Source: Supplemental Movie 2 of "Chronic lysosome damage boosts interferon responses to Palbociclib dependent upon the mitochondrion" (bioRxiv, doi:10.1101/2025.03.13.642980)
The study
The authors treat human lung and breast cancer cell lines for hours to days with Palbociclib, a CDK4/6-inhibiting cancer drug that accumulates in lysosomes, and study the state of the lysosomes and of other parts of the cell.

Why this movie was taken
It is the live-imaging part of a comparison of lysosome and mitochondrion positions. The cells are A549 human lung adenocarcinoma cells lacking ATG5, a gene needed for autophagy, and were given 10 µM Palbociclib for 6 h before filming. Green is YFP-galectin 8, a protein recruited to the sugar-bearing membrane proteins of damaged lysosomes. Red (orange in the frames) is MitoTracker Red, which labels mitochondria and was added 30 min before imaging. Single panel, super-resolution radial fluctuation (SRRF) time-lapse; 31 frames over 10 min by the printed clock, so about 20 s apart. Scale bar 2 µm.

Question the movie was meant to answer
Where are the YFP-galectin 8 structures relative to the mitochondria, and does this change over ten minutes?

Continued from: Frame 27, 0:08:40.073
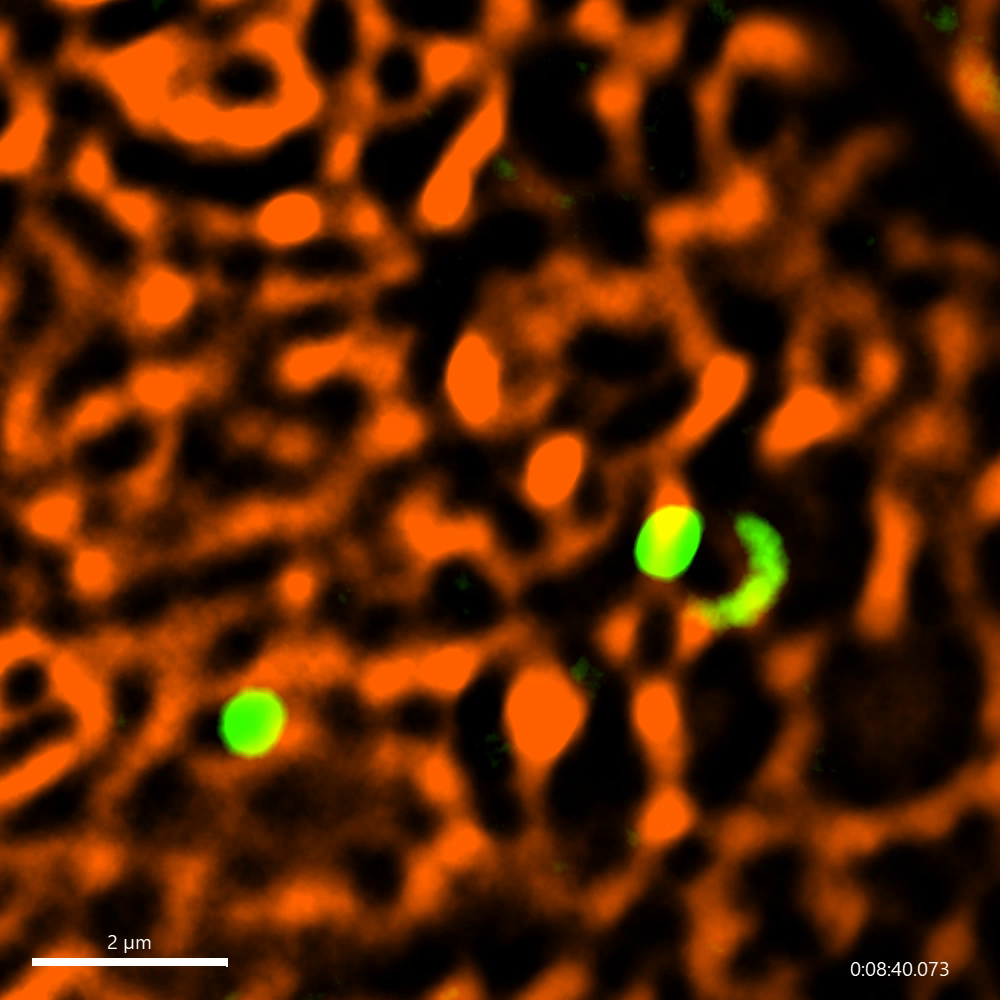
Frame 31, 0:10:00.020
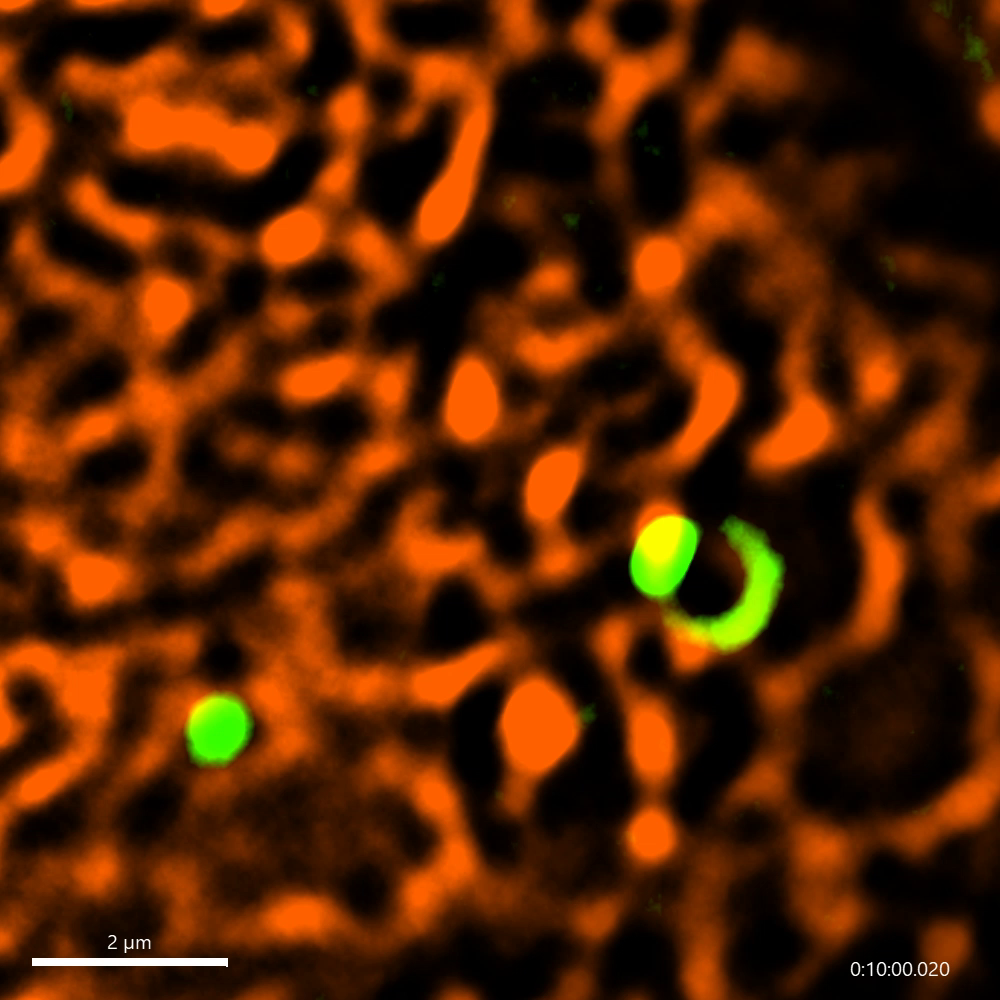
The damaged pair ends the movie still bordered by mitochondria. Its compact lysosome moves about 0.15 µm, much like nearby mitochondria (0.1-0.15 µm), so drift suffices. The mitochondrial bead overlaps the compact lysosome's upper half more deeply, and mitochondrial signal persists under the ring. The ring's galectin 8 coat thickens and again reaches its partner, supporting focus or tilt rather than detachment at 7:00.

The central body slips sideways instead. It moves about 0.25 µm by 9:00, while neighbouring mitochondria barely move. Overlap is lost on one flank and gained on the other, yet mitochondria still border most of its outline throughout. It therefore shifts inside a mitochondrial pocket rather than leaving one partner for another, as expected for loose contacts or simple confinement.

About 3 µm from the pair, a short mitochondrial rod bends into a strand at 9:00, and its strong signal gathers into a round bead at the junction by 9:40 with dimmer links remaining; this looks like pearling rather than division. The distant mitochondrial loop loses its far arm, probably from focus, so a stable ring is unsupported.

Over ten minutes, the damaged lysosomes that stay in view remain beside mitochondria while the points of apposition shift. This fits renewable contact, but crowding and depth overlap are not excluded.

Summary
Palbociclib, a weak base, becomes trapped in acidic lysosomes (PMC6756094) and can strain their membranes; galectin 8 then binds the exposed lumenal sugars. Without ATG5, autophagic clearance should be impaired. Several lysosomes are already coated at 0:00, including a swollen ring paired with a compact body, and no clear loss or new recruitment of galectin 8 follows. The whole field shifts about 4 µm by 10:00, step for step as in the paper's companion movie with the same clock, so this is drift of the cell or specimen. Relative to the field, the ring, its partner and the central body end only about 0.4-0.7 µm from where they began and never stray more than about 1 µm. A small lysosome is the exception: it runs at up to about 75 nm/s by 1:20, turns back at 1:40, resumes by 2:00, probably on motors, and is lost by 2:20. A mitochondrial tubule presses against the pair at 1:40, then leaves a bead there by 2:20 through fission or undone end contact. The pair rolls against its mitochondrial neighbours at about 5:40 and 7:20, while the bead shifts from cap to flank and back. The central body slips within its mitochondrial pocket at about 5:40 and 9:00. Mitochondria elsewhere also connect and separate, so remodelling is not specific to damaged lysosomes.

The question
This movie answers it partly. The galectin 8 structures that stay in view remain beside, or partly overlap, mitochondrial signal throughout, while the exact contact sites change. The pair is bordered on several sides at 1:40, with the bead capping the compact lysosome at 4:00, flanking it at 6:20 and capping it again at 10:00. But the mesh is dense: an outline of the same size placed elsewhere in it has mitochondrial signal along about 40% of its length and almost never none. The pair scores about 20-45% in most frames checked, no more than chance, so its proximity alone does not show attachment. The central body scores about 60-85% with little signal beneath it, matched by only about 2% or fewer of random sites from about 3:20, so it sits in a mitochondrial pocket. The small lysosome's contacts were brief. MitoTracker signal more than doubles in the first 40 s, in the companion movie too, which prevents a fair test of whether overlap increased. Possible depth overlap and the lack of undamaged lysosomes leave specific attachment unproven.

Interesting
1. The ring and its compact partner stay together for ten minutes and turn as a flexible unit. In HeLa cells, ordinary tethers between lysosomes last about a minute (PMC9437119), so this pairing is unusually long. They could be persistently tethered lysosomes, a stalled fusion or fission, or one compartment with a bud. I am confident they persist together, but not why. Correlative electron microscopy would show membrane continuity; photobleaching the partner would test galectin 8 exchange.

2. Galectin 8-positive lysosomes differ in mobility: the small one runs back and forth while the others are confined. Damage may therefore not abolish motor transport. Sucrose-swollen lysosomes diffuse less but keep normal active transport (PMC3908945), so tethering or crowding is a likelier limit on the large ones than size alone. I am moderately sure, because the small body's identity between frames is inferred. Faster volumetric imaging with labelled microtubules, plus nocodazole, would test this.

3. Round spaces of about 1-2 µm exclude mitochondria but lack a galectin 8 coat, including one bordered by mitochondria below the ring at 10:00. They could be swollen but unruptured lysosomes; with chloroquine, galectin 3 marked small remnants of ruptured lysosomes (PMC12128658), so swelling need not mean rupture, and the compact bodies here could be such remnants. This is a guess; other vacuoles or lipid droplets would look similar. LAMP1, an acidity probe and a lipid-droplet dye would distinguish them.

